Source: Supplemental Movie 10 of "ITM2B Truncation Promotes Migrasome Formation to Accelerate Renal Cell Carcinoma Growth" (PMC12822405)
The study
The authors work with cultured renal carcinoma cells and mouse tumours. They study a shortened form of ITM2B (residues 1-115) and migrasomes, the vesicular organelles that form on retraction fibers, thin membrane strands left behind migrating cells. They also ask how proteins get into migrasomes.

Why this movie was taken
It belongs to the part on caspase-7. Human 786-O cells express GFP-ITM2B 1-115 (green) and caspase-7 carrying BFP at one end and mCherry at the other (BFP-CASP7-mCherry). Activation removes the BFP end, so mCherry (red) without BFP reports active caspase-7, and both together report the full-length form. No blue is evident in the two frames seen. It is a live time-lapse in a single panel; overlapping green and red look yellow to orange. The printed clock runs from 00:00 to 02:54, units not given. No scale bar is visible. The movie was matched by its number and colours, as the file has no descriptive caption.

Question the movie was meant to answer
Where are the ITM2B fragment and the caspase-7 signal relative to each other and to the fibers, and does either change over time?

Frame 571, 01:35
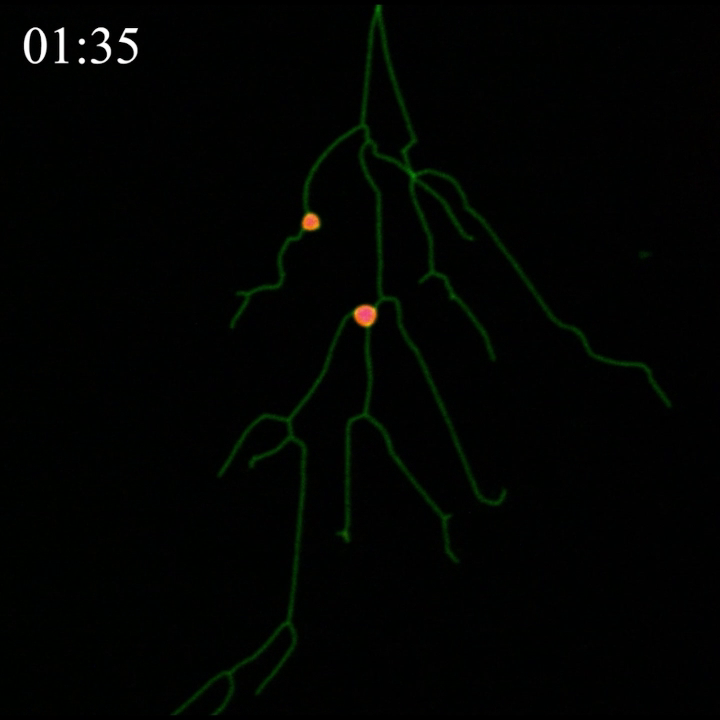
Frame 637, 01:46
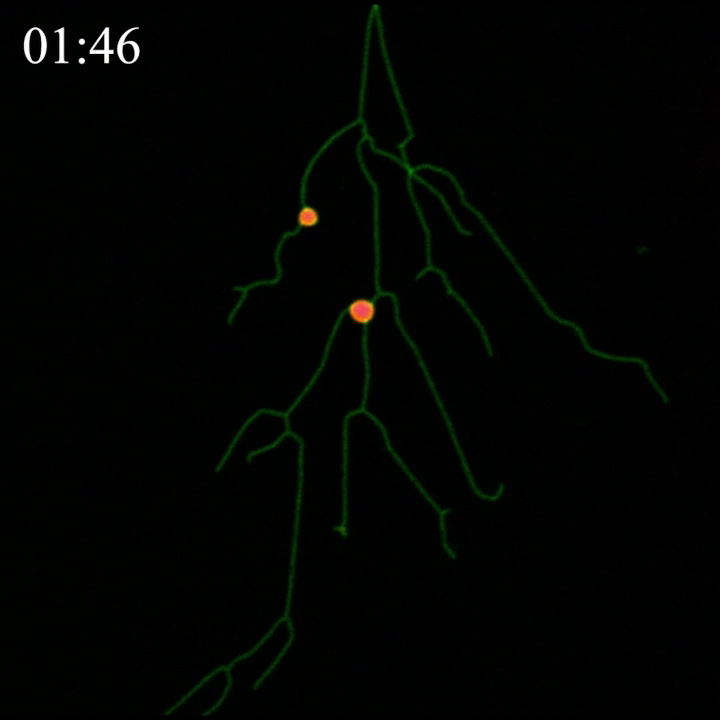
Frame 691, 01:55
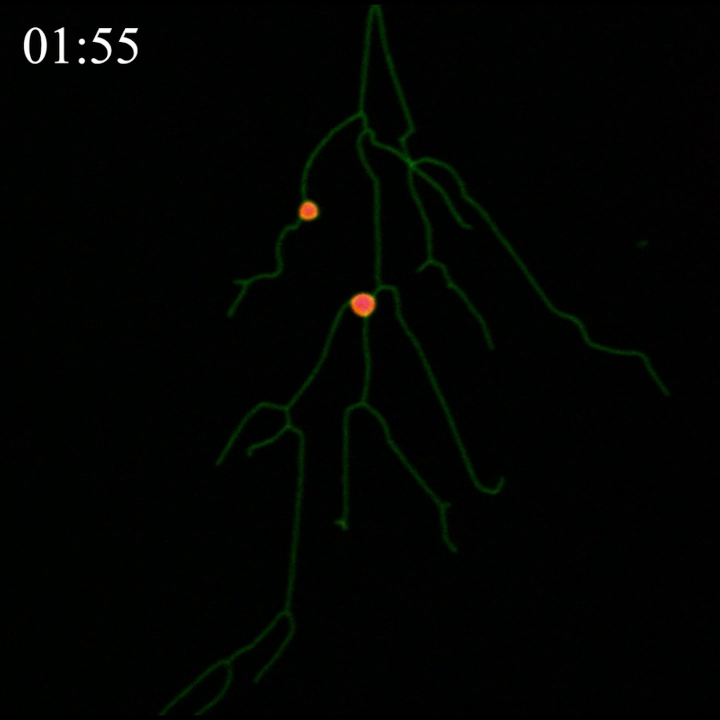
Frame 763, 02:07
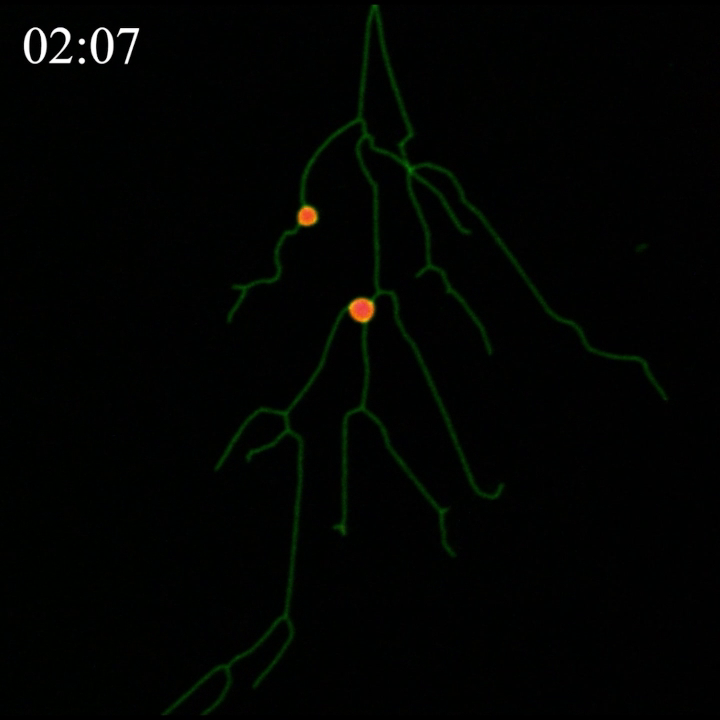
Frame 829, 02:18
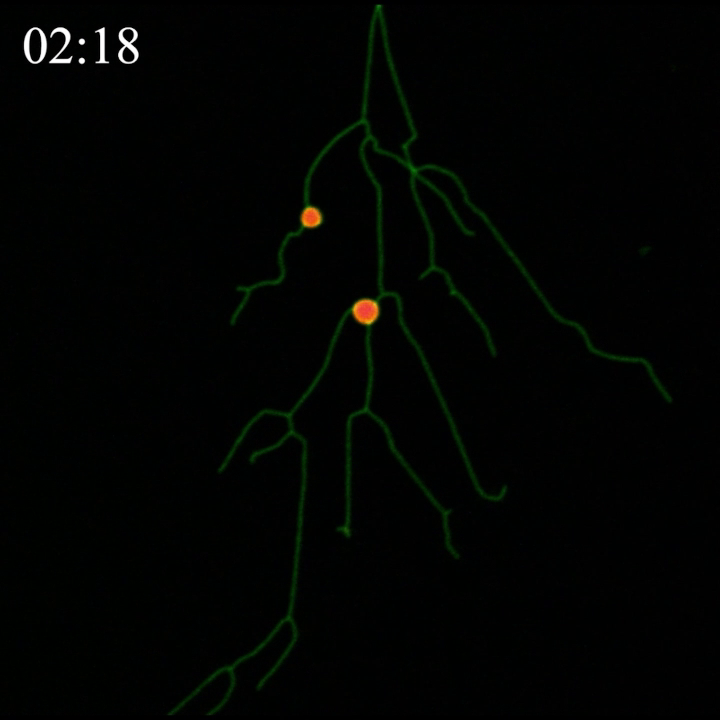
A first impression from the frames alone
If caspase-7 is being cleaved, the freed BFP has to go somewhere: loss of BFP from an apparently intact vesicle is not explained by cleavage alone. Seen: BFP fades inside bodies that keep a continuous GFP-ITM2B rim and keep mCherry, and no matching BFP rise is evident in the adjoining fibers. Known: cutting a linker separates two fluorescent proteins but does not quench BFP, so a sealed lumen should stay BFP-positive. Inference: the BFP fragment may escape through the neck while the mCherry-bearing enzyme is held back, by tethering to the ITM2B fragment or by its larger assembly. It may instead be degraded or quenched (for example by a change in lumenal chemistry), or BFP may be bleaching. Selective escape would be informative, because it would mean the mCherry part is retained by binding and not by a closed membrane.

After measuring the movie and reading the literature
Blue tag fades as two migrasomes swell
In two of two surviving vesicles left behind by a cancer cell, the blue tag on caspase-7 dims about five-fold; swelling explains part of this but not all, the red tag is clipped so its retention cannot be measured, and whether the cut-off blue piece escapes is untested.

Here caspase-7 carries a blue tag (BFP) at one end and a red tag (mCherry) at the other; activation cuts off the blue end. The first reader noted, correctly, that cutting does not quench BFP, so fading blue in an intact vesicle needs another reason.

First, what went against my reading. I expected swelling in a sealed vesicle to explain the fade. Fitted alone, it fails in 2 of 2 bodies, and in the lower body a plain exponential loss fits better than any dilution model. The tests that would separate bleaching from escape (photobleaching one body, a free inert protein, a blot for the BFP piece) cannot be run on a movie.

The fade is real in 2 of 2 surviving bodies, one field. Central blue falls from 61 to 10 and from 110 to 21 between frames 540-600 and 1000-1050; Fig 5H shows the same colour shift. Green rims stay continuous. Fibers near the lower body gain no blue, although half a level would have been detected; a thin fiber might show little more, so this is weak evidence.

Two facts limit its meaning. Both bodies more than double in volume. Blue multiplied by volume keeps 74-87% to frames 840-900, when brightness has already halved, then drops to 18-33%, or about half by another method. And red is clipped in both, so its retention cannot be measured.

The best account, about 50%, is dilution plus a further loss by bleaching, display black level, or both. A black level is not established: offsets disagree between bodies. Bleaching is plausible over about 175 exposures, but blue times volume held or rose over frames 240-600, so new BFP would have had to mask it.

Selective escape stays possible at about 8-10%. The paper offers a mechanism, since the ITM2B fragment binds p10 and not full-length caspase-7. Against it, 3 of 3 fading bodies lose red together with blue. In one of them, green at the tip falls less, from 117 to 73, above a fiber level near 50. Macrophages fed migrasomes with this reporter show blue as well as red spots (Fig 6C), so BFP is not lost from every migrasome; those blue spots are not quantified.

The paper reports accumulation of caspase-7 with swelling and does not discuss the colour change. Its blots retain some full-length caspase-7 in migrasomes, in bulk and untimed. None of three other movies opened carries the reporter. What remains is a sound point of logic and an unexplained excess loss in two bodies; the cause is untested.

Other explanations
1. Photobleaching as main cause, about 25%. For: about 175 exposures; loss-only model is best in L; fiber green falls about 15% (56.8 to 47.9); TagBFP halves after about 90 images in one bacterial setup (BFP type and dose here unknown). Against: over frames 240-600 blue x volume holds in U (0.80-1.02) and rises in L (to 1.34-1.52), so influx would have to mask it. Needs a no-interval or dose control; cannot be run.

2. Selective escape of freed BFP with mCherry-p10 held back, about 10%. For: some loss beyond dilution is needed in 2 of 2; co-IP shows ITM2B 1-115 binds p10 and not full-length CASP7 (Fig 5I). Against: no fiber rise around L (limited power); red fills the lumen, not the rim, though internal vesicles could hold it; 3 of 3 fading bodies lose red and blue together, so mCherry is not always held; Fig 6C shows blue puncta in macrophages fed migrasomes for 24 h, so BFP is not lost from every migrasome. Needs FRAP, a free inert protein and a BFP-fragment blot; none can be run.

3. Degradation or chemical quenching, about 10%. Untested.

4. Gross rupture, under 5%. Rims stay continuous and 2 of 2 bodies keep growing.

5. Codec or colour artefact: rejected by Fig 5H.

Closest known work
Nearest: PMC12822405 (source, opened): same movie and reporter; active caspase-7 tethered through p10; BFP fate not treated.
PMC9786993 (opened): migrasomes grow as they receive cytosolic content, and can leak or rupture; leaves open whether cytosolic proteins enter by diffusion or sorting. Same: influx, growth, leak. Differs: no two-tag comparison.
PMC9950420 (opened): swelling, then TSPAN4 recruitment and growth. Same: growth. Differs: membrane, not lumenal cargo.
PMC11473597 (opened, passages): review; cytosolic cargo mechanism undetermined.
PMC4469896 (opened, passages): TagBFP bleaching in bacteria; differs in organism and light dose.
Left as new: only the measurement that blue falls more than swelling predicts in 2 of 2 bodies, cause unknown. Seven literature searches (24-27, 29, 31, 33) returned no paper on selective escape of a cleaved tag from a migrasome.

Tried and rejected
Sealed dilution alone: rejected in 2 of 2. Calling the whole fade a display artefact (my first filing): withdrawn, black level not established. The claim that green stayed while red left body C: corrected; green also fell, from 117 to 81 and then 73. Codec artefact (Fig 5H). Thresholded fiber means (selection bias, replaced by a fixed skeleton). Unclipped red by edge fitting: amplitudes 250-1600, not identifiable. First alignment ran out of memory. Movies 9, 11, 8 as controls: no BFP reporter.

